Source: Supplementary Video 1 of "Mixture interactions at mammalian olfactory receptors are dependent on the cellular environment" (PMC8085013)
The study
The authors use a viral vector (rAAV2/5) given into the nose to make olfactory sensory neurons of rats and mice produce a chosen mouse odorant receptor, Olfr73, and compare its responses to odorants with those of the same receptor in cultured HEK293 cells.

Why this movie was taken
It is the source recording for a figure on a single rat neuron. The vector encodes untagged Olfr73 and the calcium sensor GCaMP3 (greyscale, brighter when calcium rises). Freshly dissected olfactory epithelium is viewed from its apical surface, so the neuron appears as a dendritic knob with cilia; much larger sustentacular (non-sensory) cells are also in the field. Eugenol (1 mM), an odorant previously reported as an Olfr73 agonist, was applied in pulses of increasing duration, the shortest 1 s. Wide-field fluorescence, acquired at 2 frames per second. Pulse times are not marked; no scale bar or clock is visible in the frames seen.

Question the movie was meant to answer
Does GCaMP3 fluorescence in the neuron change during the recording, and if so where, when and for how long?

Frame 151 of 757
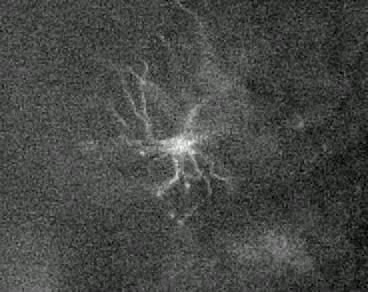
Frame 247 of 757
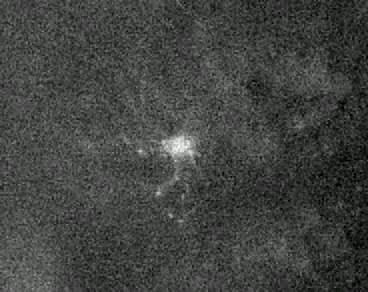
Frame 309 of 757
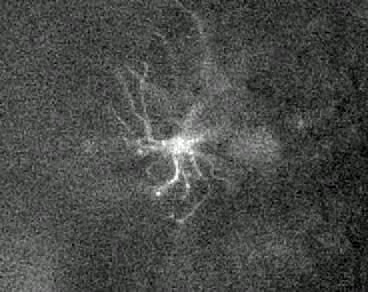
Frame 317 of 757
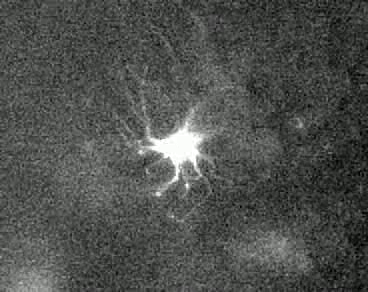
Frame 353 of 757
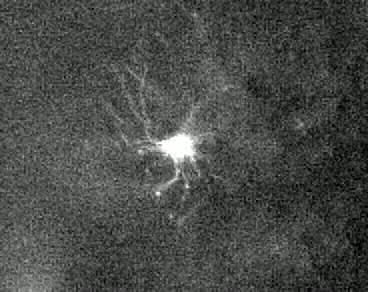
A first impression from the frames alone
Cilia light up about equally in all three responses, but the knob is flooded only in the second and third. Seen: at frames 151-152 the ciliary arbor is as fully traceable as at 309 and 549, yet the knob then rises only modestly (about 30% in the notes). By 317 and 557 it saturates within a few seconds, after the cilia. Known: odorant-driven calcium enters through ciliary cyclic nucleotide-gated channels, and knob and dendrite calcium can also come from voltage-gated channels. Inference: the near all-or-none step suggests a duration-dependent gate between cilia and knob, such as sustained chloride-assisted depolarisation recruiting voltage-gated channels or buffers filling, rather than passive spread in proportion to the ciliary signal. Short pulses may be registered in cilia without loading the knob.

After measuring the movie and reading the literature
Brief odour pulse lights cilia, barely the knob
In one rat smell neuron, a one-second odour pulse lit the sensory hairs strongly but barely raised the signal in the knob they grow from, while later, longer pulses lit both; the source paper's Figure 2B already plots and describes the weak knob response to the short pulse.

An olfactory neuron detects odour with cilia that radiate from a small knob at the tip of its dendrite. The first reader saw cilia light in all three responses while the knob flooded only in the second and third. All of this rests on one neuron and one trial per duration.

What no test here can supply comes first: there is no channel blocker, voltage record, raw data or reversed pulse order. The proposed gate is untested.

The knob step is real. In the movie the later knob responses are clipped (81-90% of pixels), but 638 ring pixels that never clip gain 7.6, 44 and 50 units, or 8, 38 and 34 after gain correction. 'Cilia about equal' is only partly right. Of 9 ciliary segments, 9 respond to the first pulse and 8 to all three; 7 keep a similar amplitude in the second response and 6 in the third, while two shrink and an inner one grows. Of the two ciliary spots in the published plot, one is roughly equal and the other more than doubles. Cilia lead the knob, though in the second response by as little as one sample from the inner cilia.

The knob does not simply sum what the cilia show. Eighteen integrator variants fitted to the first response all under-predict the later ones; the closest gives 15 and 18 units where 44 and 50 were seen. They share one training trial, and fluorescence is not calcium. Ciliary calcium often exceeds 1 uM, so the sensor may be near its ceiling, and receptor current is known to be steep. I favour steep transduction read through a saturating ciliary sensor, about 55%. Voltage-gated entry is possible, since knobs respond to depolarisation. The authors' knob signal includes the underlying dendrite, so the flood may lie partly below the knob. A diluted first pulse and priming remain open. Graded knob responses in other cells speak against an all-or-none rule, and another study drove knobs with 100 ms pulses of an odour mix, so short pulses as such need not spare the knob.

The mouse movie cannot test this: both its responses flood the knob.

The source paper already reports the finding. Figure 2B plots it, and its legend calls the 1 s knob response 'nearly threshold' and the ciliary increase 'much stronger'. Figures 1, 3, 4 and the supplement add no duration series. I found no mechanism offered. The figure's time bar and the stated 2 frames per second disagree about twofold.

The observation is genuine and already published; the gate remains a hypothesis.

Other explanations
Probabilities overlap; rivals can coexist.
1. Ciliary sensor ceiling plus ordinary spread, no gate. For: 7/9 segments do not grow appreciably from R1 to R2. Against: spot 2 grows 33 to 78%. ~25% on its own.
2. The 1 s pulse arrived more dilute, so effective concentration differed. For: inner cilia peak ~12 frames after onset in R1 v ~8 in R2; manifold and needle delivery, with Methods describing 5 s pulses only. Against: distal cilia rise as fast. Not excluded, ~25%.
3. Order or priming. For: always increasing order; distal baseline raised before R2 (2.5 to 6.6). Untested, ~15%.
4. Voltage-gated calcium entry supplies much of the knob/dendrite rise. Knobs respond to KCl. Untested here, ~40%.
5. Clipping or display stretch as the cause. Excluded as main cause: never-clipped pixels still step 7.6 to 44 to 50 (8/38/34 gain-corrected).
6. Focus or motion. Arbor stays in place; a static speck shows no step, but its noise is +/-8 units, so this is a weak test. Under 5%.

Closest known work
Nearest: PMC8085013 itself (opened by passages): same cell, same disparity, described and plotted. Left over: only the per-segment count and the failed integration test on one neuron.
PMC9960254 (opened by passages): ciliary calcium imaging with current recording; very steep current. Differs: caged cAMP, no knob-versus-cilia duration test in passages read.
PMC3012700 (opened by passages): frog cilia, channel positions, ciliary calcium >1 uM. No knob calcium.
PMC2621343 (opened by passages): mouse knob calcium to KCl, IBMX, caffeine; could not resolve cilia.
PMC8126451 (opened by passages): en face knob GCaMP6f responses to 100 ms odour pulses, so short pulses as such can drive knobs.
Salamander single-cilium imaging (Leinders-Zufall and colleagues): lead only, not found in the open set.

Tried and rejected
Repeated decoded frames: none. Mask bias from R1: redrawn from all three responses. Clipping: never-clipped pixels still step. Gain drift: step survives correction. Linear, squared and cubed integration: all fall short. Weak-pulse repeat in S2: absent. A dip and rebound of distal cilia during R3 (second hump in Fig 2B spot 1) was not pursued, since knob halo in local background could contribute.

